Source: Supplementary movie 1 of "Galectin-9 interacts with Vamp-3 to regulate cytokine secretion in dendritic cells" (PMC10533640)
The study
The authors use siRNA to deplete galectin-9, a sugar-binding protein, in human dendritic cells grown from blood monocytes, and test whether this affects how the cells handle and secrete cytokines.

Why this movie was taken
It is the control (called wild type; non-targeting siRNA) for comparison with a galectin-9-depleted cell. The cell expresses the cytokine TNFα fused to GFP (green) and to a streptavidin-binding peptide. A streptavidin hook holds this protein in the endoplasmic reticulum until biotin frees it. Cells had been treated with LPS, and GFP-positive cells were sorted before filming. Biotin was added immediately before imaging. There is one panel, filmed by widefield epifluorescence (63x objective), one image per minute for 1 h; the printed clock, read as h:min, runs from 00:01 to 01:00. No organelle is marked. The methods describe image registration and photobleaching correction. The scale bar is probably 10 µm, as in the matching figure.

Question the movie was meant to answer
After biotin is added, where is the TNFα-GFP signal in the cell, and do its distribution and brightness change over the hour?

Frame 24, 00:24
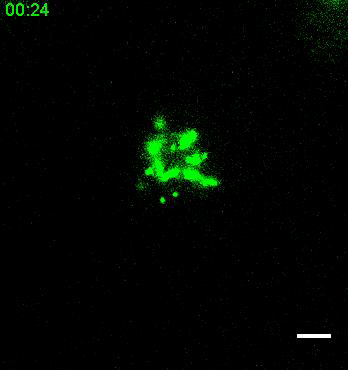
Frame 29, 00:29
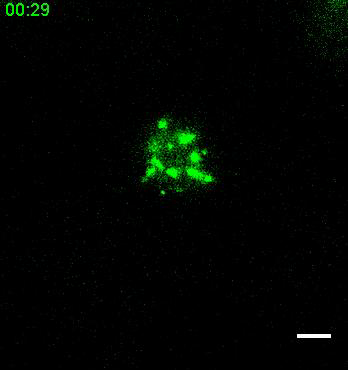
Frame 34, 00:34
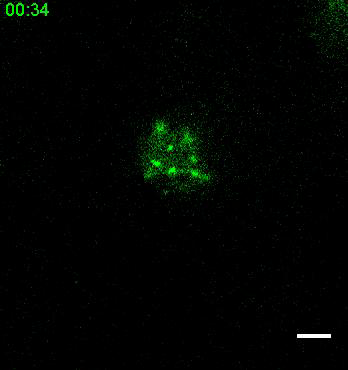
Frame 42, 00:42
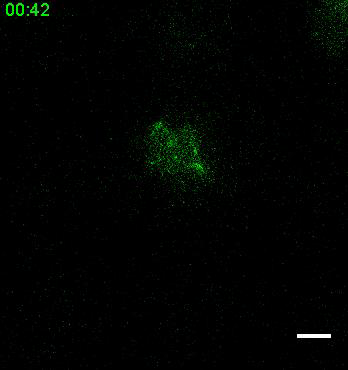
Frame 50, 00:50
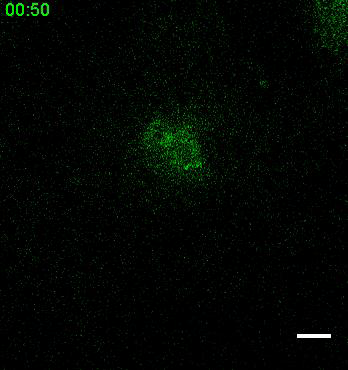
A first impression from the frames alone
Individual bodies lose signal at different times; acid quenching of GFP is an untested alternative to exit. Seen: the left flank body fades by about 00:29, the upper-right one falls to a blur by about 00:33, the lower-row pieces fade by 00:36-00:38, and the small central and upper-left ones remain until about 00:41-00:43. Even bleaching should not spare some bodies. Established: common GFP variants dim at acidic pH, and post-Golgi endosomes are more acidic than the ER. Inference: each body may have its own exit rate, may be a different organelle, or may be acidifying with cargo still inside. Focus change contributes.

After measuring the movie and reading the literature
Cytokine-filled bodies in one cell fade in turn
In one filmed dendritic cell, nine clumps of a fluorescent cytokine drop out of view one after another over about 12 minutes, but for the seven large clumps a shared decline from different starting amounts, seen through a clipped recording with wandering focus, explains most of the order, and nothing shows whether the cytokine left or merely dimmed.

First, the tests that decide the cause cannot be run: there is no z-stack, no organelle marker, no pH neutralisation and no second control cell. What follows concerns nine bodies in one cell.

After biotin the control cell gathers its TNF-GFP into bright bodies, and between about minutes 26 and 43 they drop out of view in turn. The first reader saw this correctly. The left flank and far right fall below a fixed brightness at frames 31-32, the upper right at 34, the lower row and mid right at 36-37, the upper left at 41 and the small central body at 42. Integrating over each territory keeps much the same order.

But order of fading is not order of emptying. Seven bodies are clipped at full brightness until about frame 26, hiding how much each holds. A model with one shared decay and a different load per body fits these seven to 15.6 grey levels, against noise of 9.2, and the fitted loads broadly reproduce the fade order. Some misfit remains, mainly at the far right, and one ratio changes in a way that shared decay does not predict. Separate exit rates are therefore mostly unnecessary, though not excluded.

The clear exception is one body of nine. The central spot shows no decline from frame 23 to 40, then loses most of its signal within about five minutes. The upper-left body drops in the same minutes, so a focus change is a live alternative.

Focus matters more than my first test suggested. Moderate blur does not remove enough light, but heavy defocus with black clipping comes close. Against that, several bodies dim while compact and the image does not lose overall sharpness before frame 38. The depleted cell also shows one body blurring away. Bleaching is unlikely, since the neighbouring cell stays steady.

The paper reports whole-cell Golgi exit after 20 minutes and a mean fall only in control cells; it does not follow bodies. At 30 minutes its fixed control cells range from no overlap with the Golgi marker to substantial overlap, so these bodies cannot be assigned. Acid dimming of EGFP is untested; bafilomycin raises TNF in control cells, which points to some lysosomal degradation but not to quenching.

Plateau-then-decay exit and random emptying of scattered Golgi elements are already described or simulated (PMC9861033). What is left is a per-body description in one cell. Interest is low.

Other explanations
1. Independent exit times for each body: 22%. For: central spot and residual misfits. Against: not needed for most of the order in the seven large bodies.
2. Focus or tilt as main cause: 15%. My first blur test was too mild. With heavy disc blur (radius 44 px, black offset 25) territories fall to 0.20-0.52 and the cell total to 0.39, close to the observed 0.19-0.73 and 0.40 at frame 40; moderate blur (24 px, offset 12) leaves 0.51-1.09. So defocus cannot be excluded by amount. Further for: the near-simultaneous late drop of central and upper left (frames 41-46), and upper-left core swings of 142-242 over frames 21-28. Against: several bodies dim while still compact (frames 32-38), whole-cell sharpness index rises from 0.287 to 0.374 between frames 18 and 38, and adaptive focus was used. No z-stack exists.
3. Acid dimming of EGFP with cargo retained: 8%. Tag is EGFP. Established knowledge: pKa about 6, so mild endosomal acidity gives partial dimming; a fivefold fall needs late-endosome/lysosome pH. For: bafilomycin-treated NT cells show higher TNF than LPS alone in Fig 3A,B, by antibody at 6 h, which is about degradation rather than GFP quenching. The needed neutralisation test cannot be run here.
4. Transfer between bodies: small; upper-left territory rises 1.32-fold at frame 30 while left flank falls to 0.49, but blur spill would do the same.
5. Photobleaching: unlikely as main cause, because the neighbour is steady; it is out of focus and the stack was bleach-corrected.

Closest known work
PMC9861033 (opened in passages), nearest: Golgi-zone cargo exit as a horizontal plateau of varying length then exponential decay, plus a simulation in which scattered Golgi elements lose cargo in random separate events. Same: plateau-then-fall and element-by-element loss as an idea. Differs: other cargo and cells, zone-level curves. Left as new: measured fading times of nine bodies for TNF in one dendritic cell, of which one departs clearly from a shared decline.
PMC10533640 (source, opened): same cell, whole-cell fall only.
PMC12237403 (opened in passages): RUSH Golgi residence, exponential exit, curves per cell.
PMC12508209 (opened in passages): RUSH cargo through ministacks to TGN; no per-body emptying times in passages read.
PMC3578815 (opened in passages): TNF exits macrophage TGN in tubular carriers; no per-body fading.
PMC11811055 (not opened, search result): cargo-specific Golgi exit sites.

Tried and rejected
Photobleaching as main cause. Shared decay for all nine bodies (central and upper left misfit); the same model is kept, not rejected, for the seven large bodies. My earlier conclusion that blur cannot give the loss, from Gaussian sigma up to 10 px, is withdrawn: heavy disc blur with black clipping comes close. The earlier idea that both small bodies hold a plateau is withdrawn for upper left. Log-slope fits from a check are not used, because clipping and haze bias them. Random-position peaks: 95th percentile contrast 138, 135, 87 at frames 36, 40, 42 (tail includes the real spots) against central 162, 164, 66, so central is inside that range by frame 42.

